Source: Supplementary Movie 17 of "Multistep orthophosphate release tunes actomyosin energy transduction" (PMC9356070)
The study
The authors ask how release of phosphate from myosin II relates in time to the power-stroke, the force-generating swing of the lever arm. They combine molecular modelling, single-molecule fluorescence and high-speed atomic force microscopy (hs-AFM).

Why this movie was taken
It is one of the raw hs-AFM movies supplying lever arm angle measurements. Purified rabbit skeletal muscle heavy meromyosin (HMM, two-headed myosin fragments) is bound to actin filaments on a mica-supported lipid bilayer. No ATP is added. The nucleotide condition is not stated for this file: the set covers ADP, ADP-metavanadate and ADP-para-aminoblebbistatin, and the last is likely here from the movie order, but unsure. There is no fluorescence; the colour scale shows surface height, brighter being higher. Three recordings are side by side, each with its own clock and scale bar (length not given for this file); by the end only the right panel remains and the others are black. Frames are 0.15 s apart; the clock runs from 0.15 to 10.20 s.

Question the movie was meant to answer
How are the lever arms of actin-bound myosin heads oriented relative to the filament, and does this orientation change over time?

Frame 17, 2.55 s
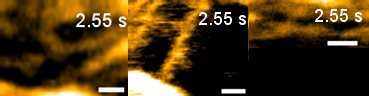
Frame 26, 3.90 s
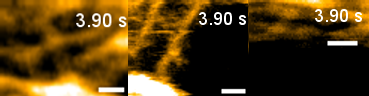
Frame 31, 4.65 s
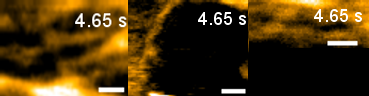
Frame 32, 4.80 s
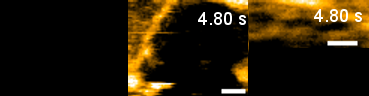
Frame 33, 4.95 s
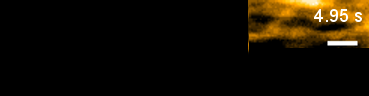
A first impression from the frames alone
The lower arm sometimes closes a small loop with the filament, as if one HMM were bound by both heads. Seen: in close-up, the arm leaving the lower knob is often joined by a second, fainter projection from the filament nearer its foot. Together with the strand they enclose a small dark pocket (suggested at 1.50 and 2.10 s, clearest at 4.05 s). The notes treat this as one lever at about 60 degrees and look to the upper knob for a partner head. Established: the two levers of HMM join at S2, so an HMM with both heads on one filament should form a triangle, with its two levers at different angles to actin. Inference: the lower knob and the faint lower projection may be the two heads of one molecule, and the upper knob a separate HMM. If so, the 40 to 80 degree scatter may partly come from switching between a merged and an open pair of levers, not from one lever swinging. The lower projection lies close to the tall body, so confidence is low to moderate.

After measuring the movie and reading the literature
Suspected myosin loop on actin not confirmed
A muscle motor molecule that seemed to make a small closed loop with its actin filament shows, in an average of 22 aligned frames, one knob with one blurred side arm and an open notch, so this one recording gives no evidence of a second bound head there.

Myosin II has two heads joined at the S2 tail. If both bind one filament, their levers should converge and might enclose a gap. The first reader saw such a loop beside the lower knob of the middle recording, clearest at 4.05 s.

The decisive test, single-headed S1, cannot be run: no such movie exists in the set. Raw heights were also unavailable. What follows concerns one knob in one recording.

The knob and its arm are real. With frames registered on filament and knob, leaving most of the pocket region out, all five averages show a bright knob, a blurred arm leaning toward the foot and a dark notch. The arm stands at 60 +/- 5 degrees to the filament in 21 frames.

The closing strand was not found. Pocket depth is zero in five of five averages and 0.6 in the average of the three cited frames. In single frames, 4 of 21 exceed 2 units and 1 of 21 exceeds 3. An open arm with shuffled residual noise gives about 9 of 21 above 2; that null is too noisy to be a calibrated rate, but there is no excess to explain. The measure can detect: an injected strand of height 15, weaker than the arm, is found in 17 of 21 frames and in the average, and enclosed gaps in the left recording read 6 to 12 units in 11 of 11 frames. A strand of height 10, or one below the black display floor, would be missed.

Some measurements go against a simple reading. The filament foot is persistently broadened, and its edge did not follow the tall body beside it, so calling it a body shoulder is unproven. Frame 27 does have more grey in the notch; this grey covaries with arm and filament height, which suggests blur but does not prove it. In other movies I saw no reproducible one-filament loop by eye (0 of 4), while the automatic count was contaminated and cannot establish absence.

The broadening lies about 29 nm from the knob. Structural work places two bound heads mostly on neighbouring actins. With 1.9 nm pixels and a 4 nm tip, that geometry should look like one merged knob (inference). Such a merged pair remains possible and untested: no filament is visible on the side to which this arm points, although the legend describes heads bound to two filaments. The paper itself acknowledges the uncertainty of one-filament binding.

Arm angle showed no detectable relation to pocket depth or notch filling (n = 21), so switching between merged and open levers is not supported as the source of angle scatter.

Verdict: knob and arm confirmed, loop not confirmed, interpretation not supported, nothing new demonstrated.

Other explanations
(1) Two heads of one HMM about 29 nm apart on the same filament, making an open triangle: 3%. For: foot broadening, grey in frame 27. Against: no strand in 5 of 5 averages, the long span, and levers pointing in opposite directions.
(2) Two heads on adjacent actins merged in the knob. This is compatible with the best explanation and predicts no pocket: about 35%, untested. For: no other filament is visible on the arm's side; the averaged arm has two weak lobes, about 76 and 50 deg to the filament. Against or unclear: lobes do not alternate (rho +0.48, p 0.03; +0.33, p 0.15 after dividing by knob height); lever plus S2 fits too.
(3) A separate head or debris at the foot: about 15%. For: the broadening persists and did not follow the body. Against: touches the body and cannot be separated from it.
(4) Switching between merged and open lever pairs makes the angle scatter: 3%. Angle against pocket depth rho 0.19, p 0.40; against notch filling rho 0.29, p 0.19, n = 21; weak associations cannot be excluded at this n.

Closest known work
Nearest: PMC8054911 (opened), cryo-ET of skeletal sarcomeres: both heads of one myosin mostly bind neighbouring actins with differently kinked levers, or split between two filaments. Same: two bound heads with different levers. Differs: adjacent sites, not 29 nm.
PMC13510625 (opened): cardiac HMM, both heads on adjacent actins with very different levers, the difference lying in a plane perpendicular to the power-stroke.
PMC6479483 (opened): rigor lead bridges, two heads diverging from one head-rod junction to adjacent actins.
PMC11358558 (opened): review of two-headed binding.
PMC9356070 (source, opened).
Left as new: nothing demonstrated.

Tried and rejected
First arm angle search (up to 95 deg) caught the filament edge; replaced by a weighted centroid limited to 30-81 deg. Registration failed in frames 30-32 (r below 0.5), so the end of the claimed range was not measured; frame 19 (r 0.79, scan spike) was left out of the single-frame counts. Whole-panel pocket counts in other movies were contaminated. The body-tracking test was inconclusive. The row-shuffled null proved too noisy to give a calibrated rate.

